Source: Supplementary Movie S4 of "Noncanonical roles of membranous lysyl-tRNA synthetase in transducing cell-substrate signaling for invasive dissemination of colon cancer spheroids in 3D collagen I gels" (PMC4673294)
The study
The authors embed spheroids of human colon cancer cells in 3D collagen I gels, change the level of lysyl-tRNA synthetase (KRS), and examine cell behaviour, adhesion and signalling.

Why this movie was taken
It belongs to a set comparing HCT116 spheroids with normal, reduced or raised KRS. This one should be clone 2-3, stably expressing an shRNA against KRS. The gel is 2 mg/ml collagen I and imaging began about 3 h after embedding. Single panel, greyscale, with no fluorescent marker described. The printed clock runs from 00:00 to 001:05:59, read as days:hours:minutes following the paper's notation, so about 30 h. The stated frame interval ("every minute for 30 min") does not fit this clock and is unclear. Scale bar 40 µm.

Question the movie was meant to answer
How do the cells of a KRS-knockdown spheroid behave in the surrounding collagen gel over about a day?

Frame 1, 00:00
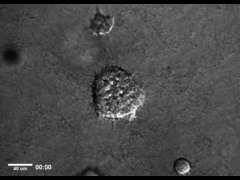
The HCT116 colon cancer cells form a compact spheroid, roughly 85 µm across, held together by cadherin-based cell-cell junctions (in other work, HCT116 cells that lose P-cadherin no longer form spheroids, PMC5773514) and surrounded by fibrillar collagen I. To invade such a gel, border cells generally extend actin-driven protrusions, grip fibres through integrins, pull on or degrade the matrix, and loosen from their neighbours. KRS charges tRNA with lysine for protein synthesis; in other work, a pool of it moves to the plasma membrane, stabilises the 67-kDa laminin receptor and promotes laminin-dependent migration. If this is the shRNA clone, the movie asks whether cells short of KRS can still complete the steps from adhesion to dispersal.

About 3 h after embedding, the spheroid is cohesive and has not invaded: no cell body has left it. Its border cells already touch the matrix, since fine spikes a few micrometres long fringe the rounded edge. A larger tuft projects from the lower right flank, and beside it the border already dips inward by about 5 µm. The spikes are probably filopodia, though collagen fibres caught on the surface could look similar. A smaller cell or cluster above it also bears pointed protrusions, while a rounder body below, about 27 µm across and so probably several cells, is nearly smooth; engagement with the gel varies. The shaded and bright rims come from the relief-type optics, not from polarity. KRS level cannot be read from this unlabelled image.

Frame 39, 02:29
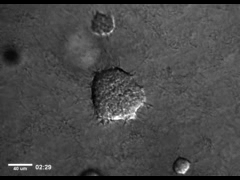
The border cells are engaging the collagen while the spheroid stays cohesive. Over about two and a half hours its rounded outline becomes more angular, with corners where spikes meet the gel and flatter edges between them. That shape would fit actomyosin tension strung between adhesion points. The collagen gives modest support: from about one hour, fibres beside the left border move roughly 0.6 µm toward the spheroid and those below and to the right 0.2-0.3 µm, with less movement farther away. A slow warp of the gel could contribute. The early tuft on the lower right flank fills in to a broader corner by about one hour, and a spike roughly 10 µm long later projects just above it. Protrusions therefore turn over and regrow, which makes filopodia more likely than passively trapped fibres for at least some of them.

The coarse bumps across the spheroid fade to a fine grain, perhaps because the cells flatten against one another, but a focus shift could do the same. The upper cluster loses its longest spike and stays put; the lower body turns from round to angular, with blunt corners. No cell body has left the spheroid, so it shows matrix engagement but not dispersal.

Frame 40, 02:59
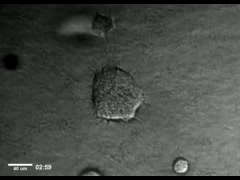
The spheroid is still cohesive and touching the collagen, and this moment adds no advance. The focal plane and lighting have both shifted, so different collagen fibres come into view and the cells are seen at another depth. At this level too, spikes project from the right-hand corner and finer ones fan from the lower right, so the border cells engage the gel at more than one depth. The edges between the corners look straighter and the inward curve between the two lower right corners looks shallower. A taut, contractile border could look like this, but so could a different optical section, and the two cannot be separated here.

The upper cluster appears angular, with thin spikes above and a pointed one below, and the lower body appears round. For the same reason, neither difference shows that one group has gained grip or the other has lost its corners. The changed fibre texture is not matrix remodelling. No cell has left the spheroid.

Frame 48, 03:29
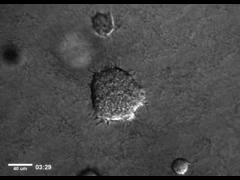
The spheroid's border cells are still exchanging protrusions with the collagen without moving into it. Compared with an hour ago at a similar focal plane, spikes now stand out more along the upper edge and at both upper shoulders, while the long spike at the right-hand corner has shortened. This site-by-site turnover fits filopodia that extend, fail to hold and retract. The right-hand corner has not advanced, and the inward curve below it keeps a depth of about 6 µm, as it had over the first two hours. Border cells there may be held between two adhesions, although the shape alone does not show force.

The upper cluster bulges farther downward with a rounded underside, and a thin process extends upward from its right side. The lower body bears a small point on its upper right, next to a fibre in the gel, so it too touches the matrix without spreading. No cell has left the spheroid: probing continues without dispersal.

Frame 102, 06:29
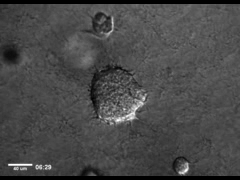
The spheroid is reshaping its lower right flank between two fixed points while remaining a single mass. The inward curve becomes a smoother concave arc about 7 µm deep, the blunt bulge below it sharpens into a point bearing fine spikes, and the right-hand corner becomes a snout-like lobe set off by a crease. A contractile edge suspended between adhesions would look like this, with the lobe perhaps one border cell bulging outward. The collagen facing this flank moves by only about 0.1 µm in three hours, however, so strong pull on the gel there is not supported; cortical stiffness or weak holds would also fit. The tip gains only about 3 µm, far short of invasion. The upper fringe persists, and a forked spike on the upper right shoulder lasts over two hours, suggesting a stable adhesion or an attached collagen fibre.

The upper cluster reaches farther: a point forms on its underside by 04:29, and a thin process later sweeps sideways for roughly 20 µm, while the cell bodies stay put. Its bright right-hand edge persists throughout. The lower body briefly raises blunt points at its top and upper right around 04:30-05:00, then becomes smooth again. Anchorage and probing continue without dispersal.

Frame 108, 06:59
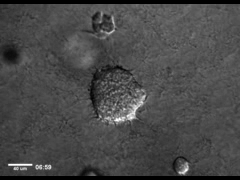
The spheroid's border cells keep their hold on the collagen, but the lobe at the right-hand corner is being reabsorbed into the group rather than leading an advance. Its crease fades, its tip becomes blunter without moving outward, and the concave edge below it shallows. One border cell may have relaxed its bulge or settled back against its neighbours, though a slight focus change could also hide the crease. This weakens the idea of pull building steadily at two sites. The lower right point still carries fine spikes, and others fringe the lower edge, so adhesion probably persists there.

The upper cluster rearranges more: a deep cleft now separates two lobes at its top, its right side moves outward a few micrometres, and its underside bulges around the base of the still-present sideways process. Neighbouring cells are probably shifting or loosening a contact; division cannot be judged without visible chromosomes. The lobes remain joined below. The lower cell stays round, and no cell has left the spheroid.

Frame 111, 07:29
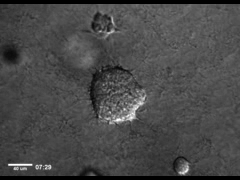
The upper cluster is now reaching into the collagen from opposite sides. A new pointed process projects roughly 10 µm from its lower right corner, while the sideways process on the left persists and its underside draws into a more angular point. Actin-driven extension followed by integrin adhesion could produce this shape, with the cell bodies pulled between opposing anchors, although neither adhesion nor force is labelled. The deep cleft at its top has largely closed into smaller bumps, so the loosening suggested earlier did not lead to separation; the cells more likely shifted against one another.

The spheroid changes much less. Its right-hand lobe stays blunt without advancing, but the concave edge below is again a clearer notch, so the relaxation noted at 06:59 was at most brief. Fine spikes remain at the lower right point and upper fringe, while the lower left spike is shorter or out of focus. The lower cell stays round, and no cell has left the spheroid.

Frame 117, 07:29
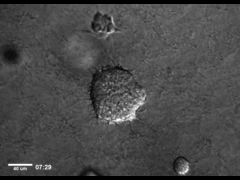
The cells show no change here because the clock stays at 07:29 and the same moment is repeated. The spheroid, upper cluster and lower cell keep identical outlines and protrusions, so this is not evidence that adhesion has stabilised or that probing has paused.

The held view does show one point of contact with the matrix more clearly. On the spheroid's left flank, among short spikes a few micrometres long, a thin line runs outward for roughly 20 µm and then appears to fork into the gel. The forking and length suggest a collagen fibre meeting the border cells rather than a filopodium, and such a fibre could carry pull from the cells into the matrix. Without a collagen or actin label, and with no movement to follow, neither its identity nor any tension along it can be settled.

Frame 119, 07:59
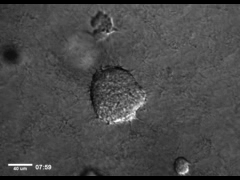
The upper cluster is redirecting its reach into the collagen, and its underside now spreads as a broad, smooth wedge instead of a shallow point. Over half an hour the lowest tip shifts about 10 µm toward the lower left, while the sideways processes on both sides remain. A cleft now cuts in from the cluster's left side, between a lobe above and the cell bearing the wedge below. One cell is therefore probably extending downward while its neighbour is left behind but still attached. Local actin assembly could be pushing out a lamellipodium-like sheet, or a cell body may be slipping along the gel; the unlabelled view cannot separate these. Either way, the opposite holds suggested at 07:29 are joined by a third direction of reach rather than replaced.

The spheroid holds its position. Its upper-left fringe and lower edge carry fewer distinct spikes, through retraction or a slight focus change, while the upper right spike and the notch persist. The thin line on its left flank, forked at its outer end, remains in place, which favours a collagen fibre over a filopodium. No cell has left the spheroid, and the lower body remains round.

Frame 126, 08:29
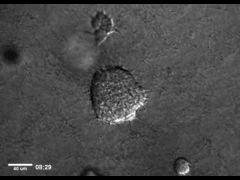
The upper cluster is pushing its newest protrusion farther into the collagen, toward the spheroid. The broad wedge beneath it lengthens by roughly 5-8 µm and sharpens into a triangle, with a nearly straight edge running from its tip to the right-hand process. This fits a cell front that has found an anchor, with contractile cortex drawing the margin taut between two attachment points, though a thin sheet tilting into focus could also sharpen that edge. The main cell bodies above barely move, so the cluster is elongating rather than migrating. The sideways process on the left remains faintly visible.

The spheroid's right-hand corner resumes probing: its blunt margin becomes ragged and sends out several fine spikes, some 5-10 µm long, probably filopodia. The corner itself hardly advances, and the notch below persists. A smooth, shaded patch bounded by a faint crease appears at the upper left border, perhaps one border cell changing shape. No cell leaves the spheroid, and the lower cell stays round.

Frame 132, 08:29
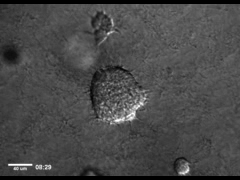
The cells show no change here, because the clock stays at 08:29 and the same moment is repeated. The unchanged wedge, spikes and notch therefore say nothing about whether adhesions have stabilised or probing has paused.

The held view does qualify two points. The upper cluster's wedge ends roughly 35 µm short of the spheroid in this plane, so the two groups have not visibly joined. Its heading toward the spheroid may be chance, or it may follow collagen fibres aligned by pull from both sides, but no aligned strand is clear between them. The smooth patch at the spheroid's upper left border is about 20 µm across, large enough for one spread cell or two neighbours. It lies within the rounded outline, so it fits border cells flattening against the group better than a cell leaving it, though relief shading could also create the facet.

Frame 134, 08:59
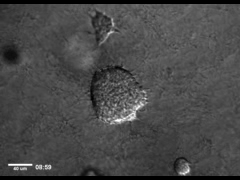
The upper cluster is stretching between several holds on the collagen rather than advancing. Its downward wedge stays within a few micrometres of its earlier position, so the push toward the spheroid has stalled for now. The bumps along its top have smoothed into a more pointed crest, with a small knob and short spikes at the upper left, and the side cleft between its cells has closed. Its outline is now an angular kite, and the edge from the lower tip to the right-hand process bows slightly inward. This fits cells flattening and contracting between opposing adhesions, although tension is not measured, and the cells remain together.

The spheroid's right-hand corner keeps probing: the spikes sent out half an hour ago are still there as a row of four or five along a serrated margin, with similar reach. Filopodia are probably being maintained or replaced at the same stretch of border, while the margin itself has not advanced. The notch, about 7 µm deep, and the lower right point persist. The smooth patch at the upper left border shrinks and regains grain, making it a transient flattening or a focus effect. No cell leaves the spheroid, and the lower body stays round.

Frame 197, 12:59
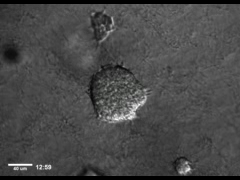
The spheroid's border cells reach their strongest probing at the right-hand corner, but the group does not follow. Over the first hour and a half the corner draws out into a point, its margin advancing about 7 µm and bearing spikes roughly 10-15 µm long. It then withdraws and broadens, leaving two or three parallel spikes by 12:59 with almost no net gain. A border cell has probably pushed out and lost its hold, while filopodia are renewed from the same stretch. The notch below becomes slightly shallower as its upper margin bulges outward. Upright spikes also become clearer along the upper edge, and on the left flank a small knob appears where fibres meet the border.

The upper cluster loses most of both sideways processes, and its lower tip blunts by about 11:30 before sharpening again. It therefore regrips without migrating, and its cells remain together.

The lower body changes most in kind. From about 10:30 its smooth surface breaks up into several distinct lobes, with dark knobs on its left side by 12:30. Its cells may be loosening from one another, blebbing, or beginning to die; nothing here identifies which, and it does not spread into the gel. No cell has left the spheroid.

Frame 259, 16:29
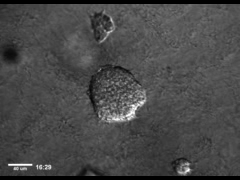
The spheroid's border cells are withdrawing their longest protrusions while the group stays cohesive. The parallel spikes at the right-hand corner shorten within an hour and are gone by about 14:29, leaving a blunt margin that has not advanced. The upper-edge spikes fade more slowly, to a low fringe by about 16:00. This staggered loss fits filopodia retracting site by site as adhesions fail to mature, though slow focus drift could hide some. Over the same hours the collagen beside the left flank moves about 0.7 µm away from the spheroid, as it would if the cells relaxed a pull. The shift fades only slightly with distance and is absent on the right, so a one-sided warp of the gel is also possible. The notch persists at about 6 µm.

The upper cluster loses the thin extension below its lower tip by about 15:30, and the tip blunts, while the short spikes on its crest remain. Before that, a faint straight line ran between this tip and the spheroid, so an aligned collagen strand there is more plausible than I allowed at 08:29. The lower body becomes more coarsely lobed and does not spread, which fits cells coming apart or dying in place better than invasion. No cell leaves the spheroid.

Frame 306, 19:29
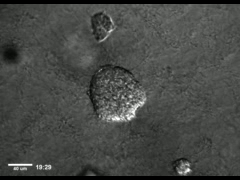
The cells are settling into a quieter, still anchored state, with less probing of the collagen and no advance. The spheroid's right-hand corner sharpens briefly around 16:59 and is blunt again by 17:29, without regrowing long spikes. Its upper margin becomes smoother and the lower right point loses its fine tip, yet the notch between the two corners persists. Protrusion has therefore declined more than the contracted shape, as if a few lasting adhesions, or simply cortical stiffness, hold the edge.

A faint straight line runs obliquely from the upper right shoulder into the gel for at least 25 µm and barely moves in three hours, so it is probably a collagen fibre. Whether the cells pull on it cannot be told.

The upper cluster gradually loses its crest spikes and rounds at the top, keeping its tapered underside and a small right-hand point. The spheroid's coarser grain may reflect focus drift, which could also hide fine spikes. The lower cell stays compact, and no cell has left the spheroid.

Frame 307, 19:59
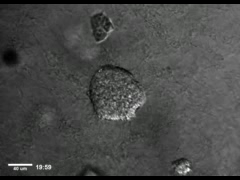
The spheroid stays anchored and quiet, and this half hour adds no advance into the collagen. Its right-hand corner remains blunt and the notch below it persists with a more ragged lower lip, while short serrations show along the bottom edge. Border cells may still be making small protrusions there, but the focus and lighting shifted at the same time, so renewed probing is not established. For the same reason, the changed fibre texture beside the spheroid is not evidence of matrix remodelling. The oblique fibre at its upper right shoulder remains faintly visible in the same place.

The upper cluster looks slightly more angular at its crest, and paler lines now divide its interior into a few compartments. These are probably boundaries between adjoining cells brought into focus, which fits cells still held together rather than separating. The lower body remains lobed and rough, and no cell has left the spheroid.

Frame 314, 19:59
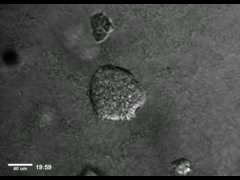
The cells show no change here because the clock stays at 19:59 and the same moment is repeated. The matching outlines of the spheroid, upper cluster and lower body therefore cannot show that probing has stopped or that adhesions have matured.

The held view does suggest that the quieter border still touches the matrix. Faint lines fan from the spheroid's blunt right-hand corner for roughly 10 µm into the gel. They may be thin filopodia, or collagen fibres drawn into line by earlier pulling, and without an actin or collagen label they cannot be told apart. On the left flank, the border carries a small knob, about 5 µm across, where fibres meet it. It has kept the same place since about 12:30, far longer than a bleb, which usually retracts within minutes, so it is more likely an attachment to a fibre or a piece of debris. No cell has left the spheroid.

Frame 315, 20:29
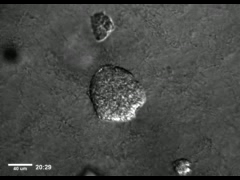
The spheroid remains anchored and quiet, with no advance into the collagen. The focus and lighting have returned to nearly those of an hour ago, and the border again looks as it did then: the serrations along the bottom edge and the ragged lip of the notch are gone. They were therefore probably a feature of the other focal plane, not a bout of renewed probing. The right-hand corner stays blunt, and the notch is still about 6 µm deep. A held border, or simply a stiff one, fits better than fresh protrusion.

The upper cluster keeps its tapered shape and its cells stay together; the slight rounding of its right side and lower tip is too small to read as a lost hold. The lower body keeps its separate lobes, so its apparently smoother left side also reflects the change of focus. The familiar patch of fibres near it is visible again, which shows that the gel there was not remodelled. The spheroid's own interior texture has changed more over the hour than the surrounding gel, so its cells are probably still shifting inside a steady outline. No cell has left the spheroid.

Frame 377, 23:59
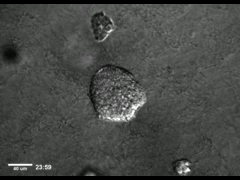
The spheroid stays anchored, cohesive and quiet, with only small changes in its border. The notch on its lower right flank becomes somewhat shallower early in this interval, by about 21:00, and then holds: a clear concavity of roughly 3-4 µm still separates the right-hand corner from the blunter lower right point at 23:59. A border cell may have spread slightly into it, though a small focus change could contribute. Neither corner advances. Lasting holds or a stiff cortex therefore remain possible reasons for the shape. A small nick in the upper border closes, and no long spikes regrow, while the knob on the left flank persists, more like a stable attachment or debris than a bleb, which usually retracts within minutes. The collagen around the spheroid hardly moves, so active pulling on it has become slight or steady.

The upper cluster keeps its tapered shape and changes little from one half hour to the next, but by 23:59 a ringed body roughly 8-10 µm across shows on its right side. This may be a rounded cell or a vacuole, perhaps brought into focus; division or death cannot be told. The lower body stays in place as a group of coarse lobes, and no cell has left the spheroid.

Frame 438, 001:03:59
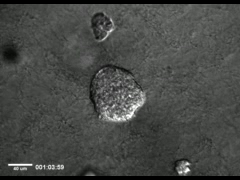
The spheroid remains cohesive and nearly still, its border shifting by only a few micrometres over four hours. The notch on its lower right flank stays distinct until about 27 h and only begins to shallow by 27:59, while the right-hand corner stays blunt without advancing. A border cell may be starting to spread into the dip, or tension there may be easing, though neither is measured. The knob on the left flank persists until about 26:30, then becomes hard to distinguish, either flattening into the border or leaving focus. Inside this steady outline the spheroid's texture keeps changing every half hour, more than the gel around it does, so its cells are probably still alive and shifting against one another. The surrounding collagen does not move measurably.

The upper cluster is almost static, its crest smoother and its tapered underside still joined. Its ringed body loses its crisp outline without separating, so a vacuole or focus effect remains possible and division is not supported. The lower body keeps its coarse, separate lobes and has not spread. No long spikes regrow, and no cell leaves the spheroid: late contact with collagen has not become invasion.

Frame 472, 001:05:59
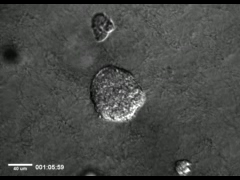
The spheroid ends the movie cohesive and in place, with its border cells adjusting locally instead of dispersing. The notch on its lower right flank, still visible at the start of these two hours, fills over roughly the first hour into a nearly straight edge, while the corners on either side stay put. A border cell probably spread into the gap as tension there eased. Just inside the right-hand corner, a coarser-grained, lobe-like patch about 20 µm across gradually stands out behind a faint crease. One or two cells may be rounding or shifting against their neighbours, though a focus drift could also raise this relief.

The upper cluster keeps its taper and small right-hand point, its cells still joined. The lower body remains a set of coarse, bright lobes, unlike the smooth sphere it was at the start, so loss of cohesion or cell death there remains possible. The oblique fibre persists off the spheroid's shoulder without visible displacement.

After about 30 h, these cells have touched and probed the collagen and may have pulled on it gently, yet none has left the spheroid. By this age the spheroid in what is probably the parental movie has sent out strands and shed single cells. That contrast fits impaired dispersal if this is the KRS-knockdown clone, but this movie alone cannot assign it to KRS.

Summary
Border cells of a cancer spheroid normally invade collagen by extending actin protrusions, gripping fibres, pulling, and loosening from neighbours. Here only the early steps appear. At 00:00 the compact spheroid, about 85 µm across, already bears fine spikes, probably filopodia, and a concave notch about 5 µm deep on its lower right flank. Its outline grows more angular over the next hours. The right-hand corner probes from 08:29, and between about 09:30 and 11:00 its margin pushes out about 7 µm with spikes of 10-15 µm, then withdraws. The smaller upper cluster is livelier: it shows a cleft at 06:59, extends a wedge at 07:59-08:29, then stalls. By about 16:30 the long spikes are gone, and after about 18 h the upper cluster barely changes. The notch shallows near 21 h and fills only at 28-29 h. The lower body, about 27 µm across and probably several cells, turns from a smooth sphere into coarse lobes from about 10:30. The 02:59 and 19:59 images show another focal plane, so their differences are not cell behaviour. No cell leaves the spheroid by 30 h.

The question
The cells stay together, probe the collagen and change shape locally, but do not disperse. The movie answers the descriptive question clearly for this spheroid in this focal plane: 00:00 and 001:05:59 show a cohesive mass in nearly the same place. The companion movies add a contrast, with identities inferred from file order. In the probable parental movie, groups of cells extend from about 10 h and a single cell separates by about 13:30, with more later. In the three other probable knockdown clones, the main spheroids stay largely cohesive but keep spikes. This fits impaired dispersal at low KRS. It does not prove it: KRS is not visible, spheroid sizes differ, and there is no rescue. Nor does the movie show which step fails: adhesion maturation, traction, matrix degradation or junction loosening. Protrusion formation, at least, is not abolished.

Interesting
First, protrusion peaks at about 10-12 h and then fades, although the spheroid's interior texture keeps changing to the end, so its cells are probably alive. Collagen beside the left flank drifts roughly 1 µm or more toward the spheroid in the first five hours and back after about 11 h, mostly by 16:30. Failing adhesions could explain both. The drift is one-sided and fades little with distance, however, so gel warping is a rival, and light damage could also quiet the cells. Confidence is high for the decline of spikes, low for its mechanism. Test with labelled actin and paxillin, beads in the gel, refocused stacks and less-illuminated controls.

Second, the lower body breaks into lobes without spreading. Its cells may be dying, blebbing or losing cohesion. Confidence is high for the change in form, low for the cause. Test with caspase and membrane-integrity markers in many small clusters.

Third, the spheroid hardly grows: its projected width rises by about 5% by 10 h and ends within about 2% of the start, and no division is discernible. Slow proliferation, gel confinement, compaction or cell loss could explain this; limited protein synthesis under KRS shortage is a guess. Confidence is moderate for little growth in this plane, low for the cause. Test with volume imaging, EdU and death markers in matched clones, with KRS re-expression.

